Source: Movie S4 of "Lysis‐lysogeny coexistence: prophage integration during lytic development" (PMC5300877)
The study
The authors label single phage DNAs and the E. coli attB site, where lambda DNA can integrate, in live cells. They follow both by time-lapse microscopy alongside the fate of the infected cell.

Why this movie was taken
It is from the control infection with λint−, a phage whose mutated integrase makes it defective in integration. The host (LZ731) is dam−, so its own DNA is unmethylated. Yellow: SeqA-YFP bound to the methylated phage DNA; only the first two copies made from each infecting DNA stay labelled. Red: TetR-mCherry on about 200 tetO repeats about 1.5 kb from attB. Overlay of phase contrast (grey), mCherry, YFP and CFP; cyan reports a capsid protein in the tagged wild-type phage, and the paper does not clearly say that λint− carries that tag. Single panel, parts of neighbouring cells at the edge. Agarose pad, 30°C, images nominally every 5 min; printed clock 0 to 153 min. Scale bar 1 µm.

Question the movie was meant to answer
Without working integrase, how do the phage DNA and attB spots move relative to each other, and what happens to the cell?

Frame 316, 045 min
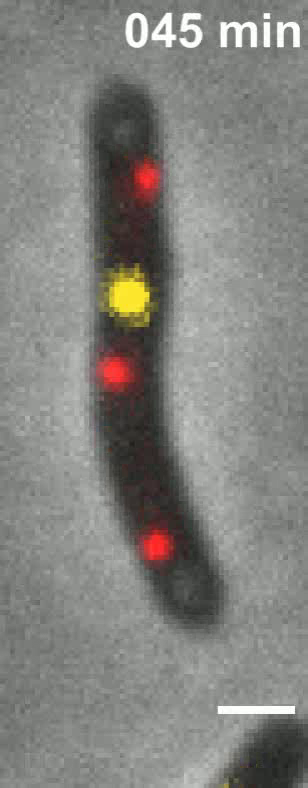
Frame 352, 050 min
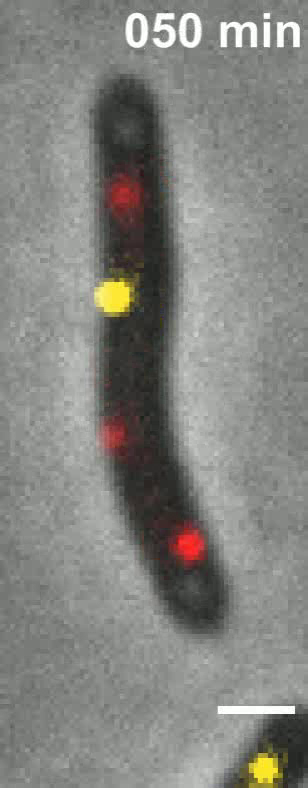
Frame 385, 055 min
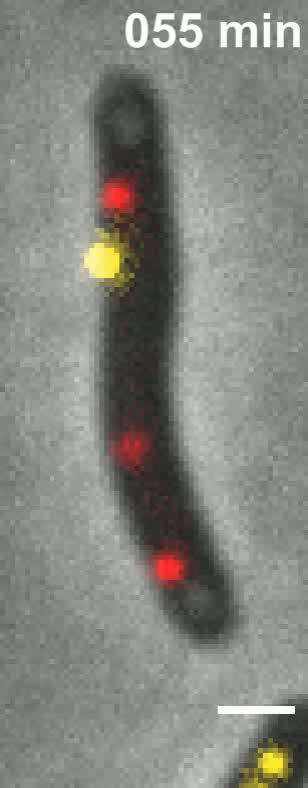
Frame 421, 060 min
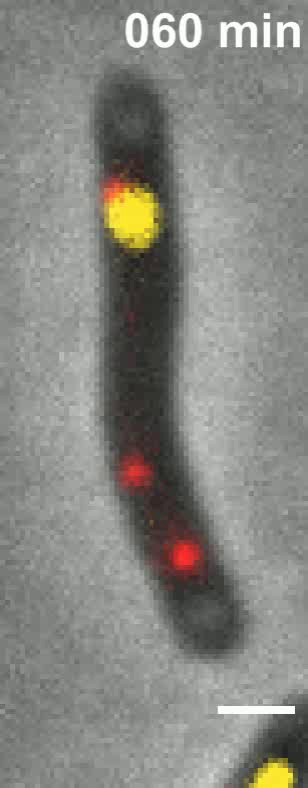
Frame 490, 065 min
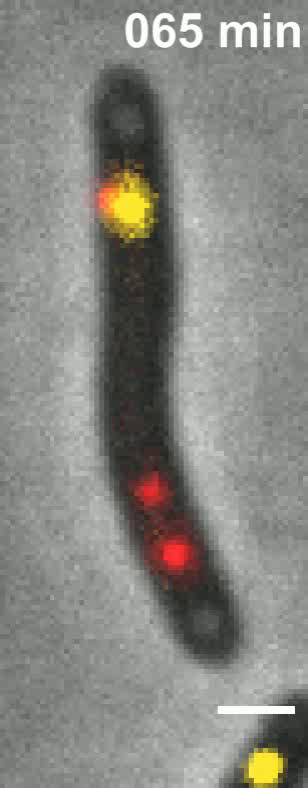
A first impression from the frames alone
Mid-cell gap opens between the phage DNA and the nearest attB, leaving the labelled phage DNA at its edge. Seen: at 45 min the phage focus and inner attB are about 1 µm apart near midcell. By 60 min they are about 3.4 µm apart because both moved outward, the attB first (50 min) and the phage DNA next (55-60 min). The phage focus does not return to the middle afterward. Inference: one process may clear both from midcell. If it is phage replication, the original labelled DNA is not at the centre of the replicating pool, so parental DNA may be displaced from the progeny or may not be the active template. The timing could mark the onset of bulk phage replication. Two independent random excursions remain possible.

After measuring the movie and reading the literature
Host DNA marks leave mid-cell during phage growth
In one bacterium infected by lambda phage, the marked host DNA and the labelled phage DNA move apart and leave the middle of the cell free of both labels until it bursts; later work by the same laboratory showed, in many other cells, that multiplying phage DNA pushes host DNA toward the cell ends.

What cannot be tested comes first: S4 labels neither progeny phage DNA, replisome nor nucleoid, and it is one cell. It can show where labelled spots go, not why.

When lambda multiplies inside E. coli, its DNA and the host chromosome share a small space. The reader saw the phage focus and nearest host attB separate near midcell from 45 to 60 min and suggested that phage replication was clearing the middle.

The distances are right: 1.00 µm at 45 min and 3.29 µm at 60 min. The start is misread. The two were already 2.41 ± 0.42 µm apart during the first 40 min; the 45-min approach is a single image. Real opening begins at 55-60 min and continues to lysis. The phage focus is off-centre in 15 of 15 images from 60 min, compared with 0.29-0.48 of cell length in the 12 before. The attB span doubles in µm, but relative to cell length it passes its starting value only near 80 min, so growth explains part of it. A joint push is not shown: steps of phage and inner attB are not opposed (r = +0.50, n = 9, p = 0.16), and upper attB was polar already at 30 min.

None of the three other movies repeats the two-sided gap. In lytic S3, attB and phage focus lie on one side of most early capsid signal, though capsid foci flank the focus later. In lytic S1 attB moves inward instead. In lysogenic S2 phage stays near midcell before division.

The source paper says that in this very cell both lambda DNA and attB migrated toward the pole, and plots polar attB in lytic cells while the lambda DNA distribution stays unchanged. It left the force unknown. The same laboratory's 2020 paper labelled all phage DNA and found expanding clusters pushing, spreading or squeezing attB in 108, 56 and 15 of 179 lytic cells. S4, S3 and S1 resemble spread, push and squeeze; that mapping is my inference.

So the reader's guess about attB is plausible and already published. What is left, labelled parental DNA at the edge of its progeny pool, is untested: gap fluorescence is flat and λint- carries no capsid tag in Table S2. DnaB, commonly colocalized with SeqA foci and kept within growing phage clusters, argues against it. A single focus settling at a favoured quarter-to-polar site is enough. A decisive test would measure the SeqA focus position within the total phage DNA cluster.

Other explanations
1. Elongation with blocked division and halted host replication, the source authors' suggestion. Length rose 53% and attB span 73% over 0-90 min; span/length stayed at or below its starting 0.58 until about 75 min, so growth and return from the 45-min dip could give most of the earlier opening. About 35% as sufficient cause for attB.
2. Independent excursions. Fits the one-image 45-min dip and phage steps of ordinary size at 55-60 min; poor for sustained attB spreading and for 15 of 15 phage images off-centre. About 60% for the apparent 45-60 min timing; under 5% for the whole.
3. The phage focus reaches a favoured quarter-to-polar or nucleoid-poor site, or sticks to host DNA (Fig. 3G; FISH). About 50% for the phage part; not separable here.
4. Artefact of drift, focus, saturation or spot identity. Spots are saturated and attB spots can merge, but micrometre moves within the cell frame exceed this. Under 5%.
5. Parental DNA displaced from, or inactive in, its progeny pool. Needs a total phage DNA label; about 7%.

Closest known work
Nearest: PMC7393140 (Trinh 2020, opened; main-text passages, not its figures or supplement). Same laboratory, with total phage DNA and attB labelled: expanding phage DNA clusters push or spread attB poleward, offered as the mechanism for the source paper's polar attB. Same: attB displacement and the proposed cause. Differs: DnaB, commonly colocalized with SeqA foci, stays within growing phage DNA clusters, which argues against general displacement of the labelled copy; I found no statement on a SeqA focus at a cluster edge. What is left as new: only that untested position of the labelled copy in one cell.
PMC5300877 (source, opened): polar attB and, in this cell, polar phage DNA.
PMC5303824 (opened, passages): a non-separating SeqA focus in 11 of 91 lytic cells, so a single focus in S4 is ordinary.
Not opened: PMC10311714 (review of phage replication compartments), PMC10066036 (mycobacteriophage replication zones and Lsr2).

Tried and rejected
Gap as a sudden event from 45 min: rejected; 2.4 µm apart before. Coupled outward steps of phage and attB: not supported. Attributing all attB spreading to a push: weakened, span/length passes its starting value only near 80 min. Faint YFP or mCherry as a sign of progeny DNA in the gap: flat. Cyan as capsid marker in S4: none and no tag; the same kind of measure detects cyan in S3 and S1. Automatic S3 axis failed on touching cells, replaced by a fixed diagonal. Searches for parental lambda DNA parting from progeny found nothing direct. Could not run: total phage DNA, replisome or nucleoid label; more λint- cells.

